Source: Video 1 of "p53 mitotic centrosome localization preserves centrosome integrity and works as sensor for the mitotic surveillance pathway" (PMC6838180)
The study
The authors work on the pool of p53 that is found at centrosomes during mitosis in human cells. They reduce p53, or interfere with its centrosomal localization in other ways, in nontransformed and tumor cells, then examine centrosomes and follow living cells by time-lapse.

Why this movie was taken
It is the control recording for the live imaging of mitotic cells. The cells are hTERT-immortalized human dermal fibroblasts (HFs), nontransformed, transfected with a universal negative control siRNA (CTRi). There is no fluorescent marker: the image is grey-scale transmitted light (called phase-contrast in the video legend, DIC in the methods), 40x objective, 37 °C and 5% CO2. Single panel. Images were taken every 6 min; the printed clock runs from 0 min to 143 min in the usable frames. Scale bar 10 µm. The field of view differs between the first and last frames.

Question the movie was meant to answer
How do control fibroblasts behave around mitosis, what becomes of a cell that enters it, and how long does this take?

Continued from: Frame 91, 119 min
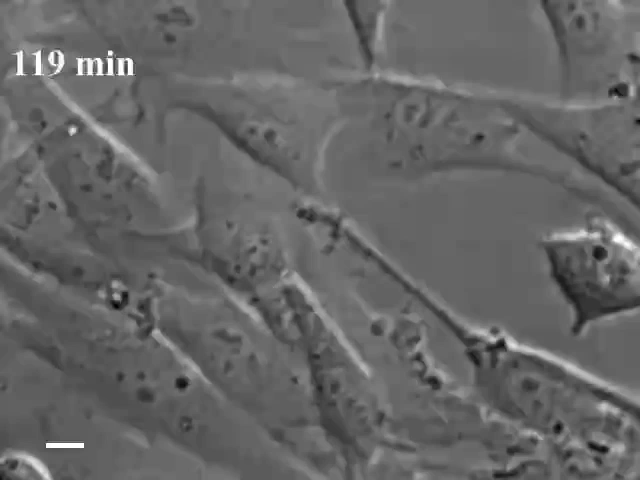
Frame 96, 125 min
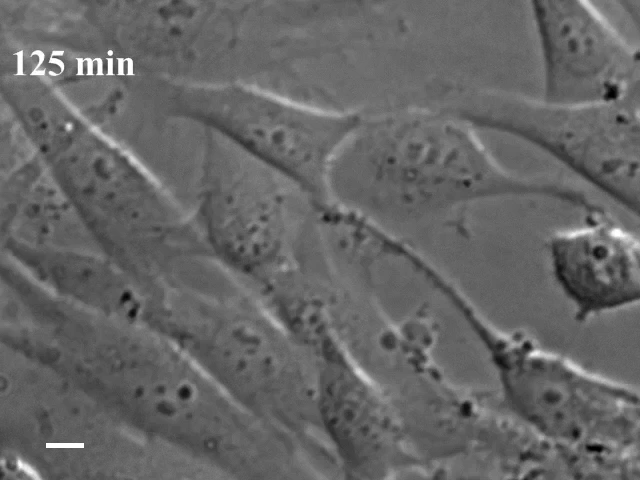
The sisters now probably draw apart, 66-72 min after anaphase onset. The upper one's granular centre moves back about 5-6 µm while the lower one's, most likely the granule-rich body below it, moves on about 4 µm with the sheet, so their spacing grows from about 16 to 23 µm. This is the first clear separation since they respread, and probably reflects each cell pulling on its own adhesions. A narrow strip and a small bright body still lie between them, which could be trailing margins or a remaining bridge. Abscission is undecided, no nuclear border is definite, and neither rounds. The crescent neighbour moves about 10 µm in the lower daughter's direction, faster than she does, and leaves her exposed.

Above them, interphase cells release a shared contact. The tapered cell whose tip touched the sheet withdraws beyond the field edge, at least 18 µm, and the sheet's margin falls back about 10 µm. The granular cell beneath shifts by a similar distance and narrows one side, opening a gap. Lost adhesion under actomyosin tension would explain both, though their order is unseen.

The central spindle cell advances about 7 µm, faster than before, while its rear cord bows, so its tension may be less even. The previously retracted cell draws in its spike another 4-5 µm.

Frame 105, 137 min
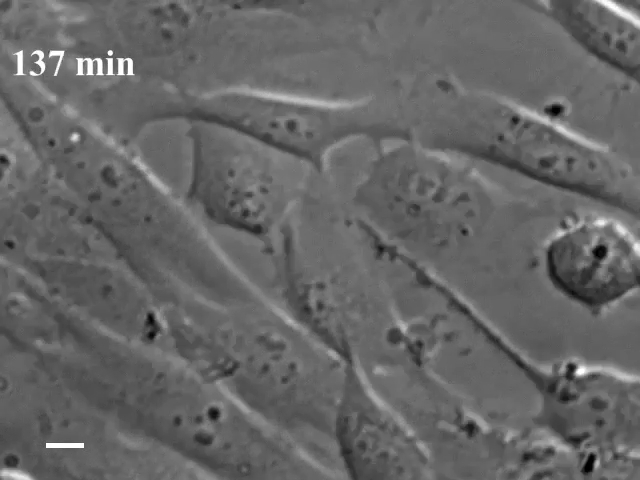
The sisters, 78-84 min after anaphase onset, continue to separate as individually moving cells. The upper one draws its granular centre away by roughly 9 µm and sharpens its lower margin beside a gap. The lower one, most likely the small granule-rich cell below, shows a sharp tapering edge of its own and slips back only a few micrometres. Their spacing grows from about 23 to 29 µm. A thin, straight process of the lower cell points back toward the upper one and could be a trailing margin or the remains of a bridge, so abscission remains unproven. The crescent neighbour moves about 8 µm further the other way and now only touches the lower daughter's tapered end.

The broad-based cell at the upper edge opens a small gap by 131 min, then withdraws its whole base by 137 min, suggesting abrupt adhesion failure. The cell beneath moves its nucleoli about 16 µm at a steadier pace.

The central spindle cell outruns its rear: its body advances about 12 µm, while the cord straightens and its tip slips about 8 µm.

The previously retracted cell becomes smoothly oval. Mitotic rounding is possible, but no chromosomes are distinguishable; the dark spot inside it is an optical speck.

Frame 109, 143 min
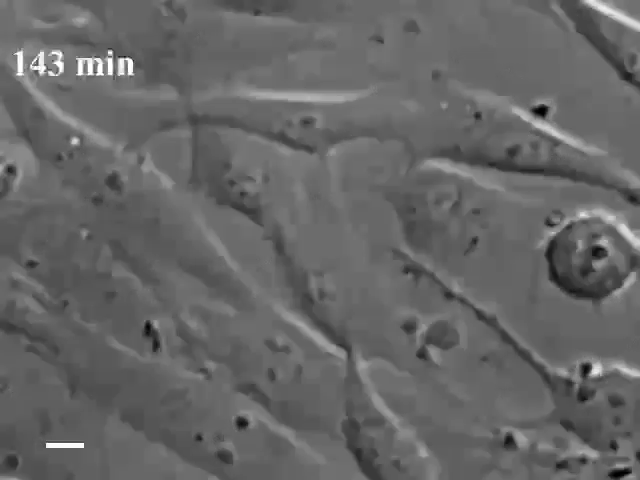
The previously retracted cell is now probably rounding for mitosis. Its pointed oval body becomes almost circular, about 23 µm across, close to the first mitotic cell's size, as its lower point and the side toward the field edge draw in. Rising cortical actomyosin tension would do this, as in the first cell, but no chromosomes are distinguishable, so detachment or stress remains possible.

The central spindle cell's rear catches up: the cord's tip slips about 12 µm while the body advances about 5 µm, suggesting that the lag at 137 min ended in tail release. The larger rounded body beside it is about 9 µm across, the size it had at 101 min, so it has neither collapsed nor grown. The cell above moves its nucleoli about 9 µm and tapers its rear.

The sisters, 84-90 min after anaphase onset, show no rounding and remain apart, the lower one stretched into a thin taper; heavy smoothing leaves nuclear reformation and abscission unproven. This control cell thus took roughly 42-48 min from probable envelope breakdown, if that is dated to 11 min, to anaphase, then divided into two daughters that respread.

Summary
In these fibroblasts, the mitotic machinery segregates chromosomes while adhesion and cortical tension reshape the cell. One cell completed the visible sequence. Its nuclear border faded between 0 and 11 min, probably marking envelope breakdown, and it pulled in its margins by 23 min and was nearly round by 35 min. Its chromosomes formed a band at 41 min and a compact metaphase plate at 53 min. Sister sets began to separate by 59 min; at 65 min two bars lay about 20 µm apart in two similarly sized, almost fully cleaved daughters. The bars became diffuse by 71 min, and the daughters respread from 77 min, becoming nearly flat by 95 min. In other cells, spindle attachment, checkpoint release and RhoA-driven contraction produce these steps; none of these molecules was visible here. The sisters stayed in contact and moved with the sheet until about 119 min, then drew apart, their granular centres going from about 16 to 29 µm by 137 min; the identity of the lower one is likely rather than certain. Neighbouring interphase cells kept migrating and retracting. A second cell rounded by 143 min, possibly for mitosis. Neither abscission nor nuclear reformation was established.

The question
The movie answers partly: clearly for one cell, but not for the control population. That cell entered mitosis, aligned its chromosomes on one plate (41-53 min), separated them into two sets (59-65 min) and produced two daughters that respread (77-95 min). The authors' legend gives about 1 h 40 min for the whole division, which matches the time from the start to flat daughters. If envelope breakdown fell between 5 and 11 min, anaphase onset followed after about 42-54 min, and near-complete cleavage by 54-60 min. The 6 min interval limits precision. Untransformed cells usually finish mitosis in about 30 min, and delays to about 90-120 min make daughters arrest [PMC11466822]; this cell was slower than typical but well below that range. No multipolar division or mitotic death was seen in it. In the paper's p53-depleted fibroblast movie, by contrast, a cell held a band-like plate from about 48 to 90 min, never visibly separated it, and broke into fragments by about 150 min. Centrosomes and p53 are unlabelled, and each movie follows one cell, so the comparison shows different outcomes but not p53's mechanism.

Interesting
1. The mother kept one thin tail through rounding, and the upper daughter later spread toward that side (77-84 min). A retained adhesion may guide respreading, as retraction fibres do in other cultured cells [PMC7614879]. Moderately sure of the spatial match, unsure of cause. Test: image paxillin or active integrin, and cut the tail by laser in metaphase.

2. Most of the time before anaphase preceded an obvious plate: scattered chromosomes lasted until 35 min, while the plate was visible for about 12-18 min. Congression may be the slow step here. Low to moderate confidence, because a face-on plate could be missed. Test: label H2B and centrosomes, image every minute in three dimensions, and measure many cells.

3. The second rounding cell had retracted sharply by 101 min, then drew in slowly before becoming circular by 143 min. It may have weakened its adhesions well before mitosis, or it may be detaching under stress. Low confidence, since no chromosomes are distinguishable. Test: follow it longer with a CDK1 activity reporter, H2B and an adhesion marker.

